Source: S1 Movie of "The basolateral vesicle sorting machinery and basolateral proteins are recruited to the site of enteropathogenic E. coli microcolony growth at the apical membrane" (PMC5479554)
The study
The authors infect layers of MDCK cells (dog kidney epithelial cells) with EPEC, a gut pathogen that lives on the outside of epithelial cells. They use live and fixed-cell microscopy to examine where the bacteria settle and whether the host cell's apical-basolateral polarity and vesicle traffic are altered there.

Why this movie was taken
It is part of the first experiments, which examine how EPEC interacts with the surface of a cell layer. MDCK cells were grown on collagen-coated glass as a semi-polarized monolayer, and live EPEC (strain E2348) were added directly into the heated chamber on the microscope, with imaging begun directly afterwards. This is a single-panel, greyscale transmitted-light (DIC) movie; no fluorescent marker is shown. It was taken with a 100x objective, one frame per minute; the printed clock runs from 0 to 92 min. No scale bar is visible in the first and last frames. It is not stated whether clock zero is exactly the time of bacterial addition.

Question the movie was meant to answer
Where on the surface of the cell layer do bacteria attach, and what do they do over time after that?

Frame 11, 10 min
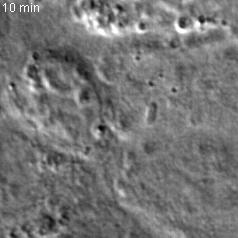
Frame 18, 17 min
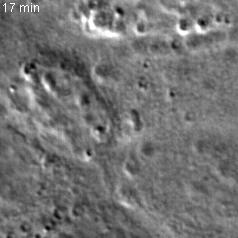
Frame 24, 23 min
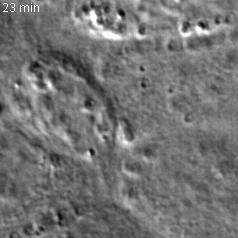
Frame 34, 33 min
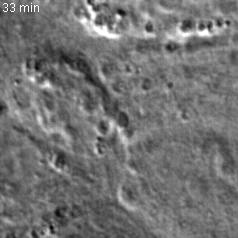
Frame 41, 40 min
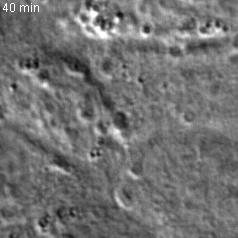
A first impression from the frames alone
One EPEC creeps over the apical surface, stops at a probable border and stays almost 70 minutes. The rod first pivots on open apical surface, then moves steadily to the ridge by about 23 min and stays parked there to the end. Nearby granules do not share its movement. The pattern suggests two steps: loose attachment away from the border, then capture at it. It could reflect membrane or cortical flow toward junctions, pilus retraction, or a stickier or sterically trapping border. The final site may therefore differ from the landing site, which fixed samples would miss.

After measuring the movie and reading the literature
Bacterium creeps to a cell corner, stays
In one movie, one gut bacterium lands near a border between host cells, turns in place, slides about 4 micrometres toward the corner where cells meet and stops there, and a cluster later forms on that spot, which is what the authors themselves show and state.

What is untested comes first. This is one bacterium in one movie (1 of 1). No junction is labelled, and nothing here tests what moved the rod.

What happens. A rod the size of an EPEC bacterium is on the cells by frame 3 (2 min). It turns through a large angle while shifting slightly away from its later home. From frame 13 to 23 it runs almost straight toward the meeting point of the borders: 30 px net of 33 px travelled, about 3.7 um in 10 min by the scale bar of Fig 1A. It then stops. Shuffling its own steps rarely gives so long a 10-min move anywhere in the track (P=0.0007, or 0.007 when its turning angles are kept), and 10 of 10 steps in the run point toward the vertex.

What speaks against a simple reading. Before the run only 6 of 10 steps point that way. The rod's centre stops 1.4-2.7 um short of the vertex, depending on where one places it. Drift is about 2 px over the whole field but 4.4 px in the ridge region, and nearby features moved between -3 and 10 px along the rod's direction, so surface or cell movement may supply up to about a third.

What must be corrected. The early position is not open apical surface: the border the authors drew lies 1.6-2.7 um from the rod's centre. And one bacterium cannot be followed for 70 minutes: the outline is lost at frame 29, two bodies appear by about frame 60-66, and a cluster is present at frame 88 after a round body hovered there. Division, arrival or both could account for it; dark area in the window falls and rises and cannot decide.

Meaning. Loose attachment beside a border, a short move and retention near a multicellular junction is the best reading of this one case. Published mean speed of EPEC on pedestals, 0.39 um/min, is close to the 0.37 here, but speed alone does not name the motor; pilus retraction, flow, and wandering with trapping remain.

Place in print. It is the paper's own example: the text, the S1 legend and Fig 1A say that the bacterium attached at or close to a junction and then moved to a tricellular junction where a colony formed. Figs 2-5 and S2 give no second case of travel. EHEC-type bacteria surfing to junctions and pausing there are published separately. Real in its main part, already reported, low interest.

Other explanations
The mechanisms below are exclusive alternatives, with rough odds for the main cause. (1) Stage or field drift: excluded as main cause; 2.1 px whole field, at most 4.4 px locally, against 30 px; <2%. (2) Carriage by membrane or cortical flow: shared movement of -3 to 10 px along the rod's direction, up to about a third, inconsistent in sign; granules lie inside the cell and do not report apical membrane flow; about 20%. (3) Actin-pedestal surfing: speed fits published EPEC mean 0.39 um/min, bacteria were pre-grown 2 h in DMEM; but very early, no pedestal seen, and straightness 0.92 exceeds the published persistence of just over 0.4, though that is a whole-track value; about 25%. (4) Pilus retraction or a tethered slide: early turning fits a loose tether; no pilus seen; about 30%. (5) Wandering followed by trapping, no directed pull: outward then inward leg fits, but the straight run is unusual under both nulls; about 20%. (6) Substitution of one bacterium by another before f28: shape and orientation continuous; <5%. After f29, division, arrival and replacement all remain open.

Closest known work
PMC5479554 (opened): same movie and same statement; left as new here are only speed, track shape, outward first leg and the loss of identity. PMC5557606 (opened, passages): EPEC Y474* and EHEC-type KC12+EspFU move at mean 0.39 and 0.36 um/min (pedestal-deficient 0.19 and 0.17); EHEC-type bacteria travel to cell junctions, pause and divide there. Same: travel, pause and colony at a junction. Differs: hours after infection, pedestals shown, two-cell junctions. PMC2669173 (opened, passages): H. pylori adheres preferentially at intercellular junctions of MDCK cells and divides there in one-minute DIC films; the passages read describe no travel. PMC4731814 (abstract from the search only, not opened): Group A Streptococcus located at tricellular junctions.

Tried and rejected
Drift as cause. Pure co-movement with surroundings, partial sharing kept. A fixed-window random-walk test, replaced by one that scans all windows. Looking for landing and travel in S2 and in Fig 2B: neither can show it. Other bodies in S1 as extra test cases (f78 bright spot, f84-87 round body): too brief or out of focus to track. Treating the whole occupied interval as the stay of one bacterium: rejected. Dark area as a growth measure: rejected, it falls and rises. Searches for pilus-driven EPEC movement and early surfing papers gave no closer case.

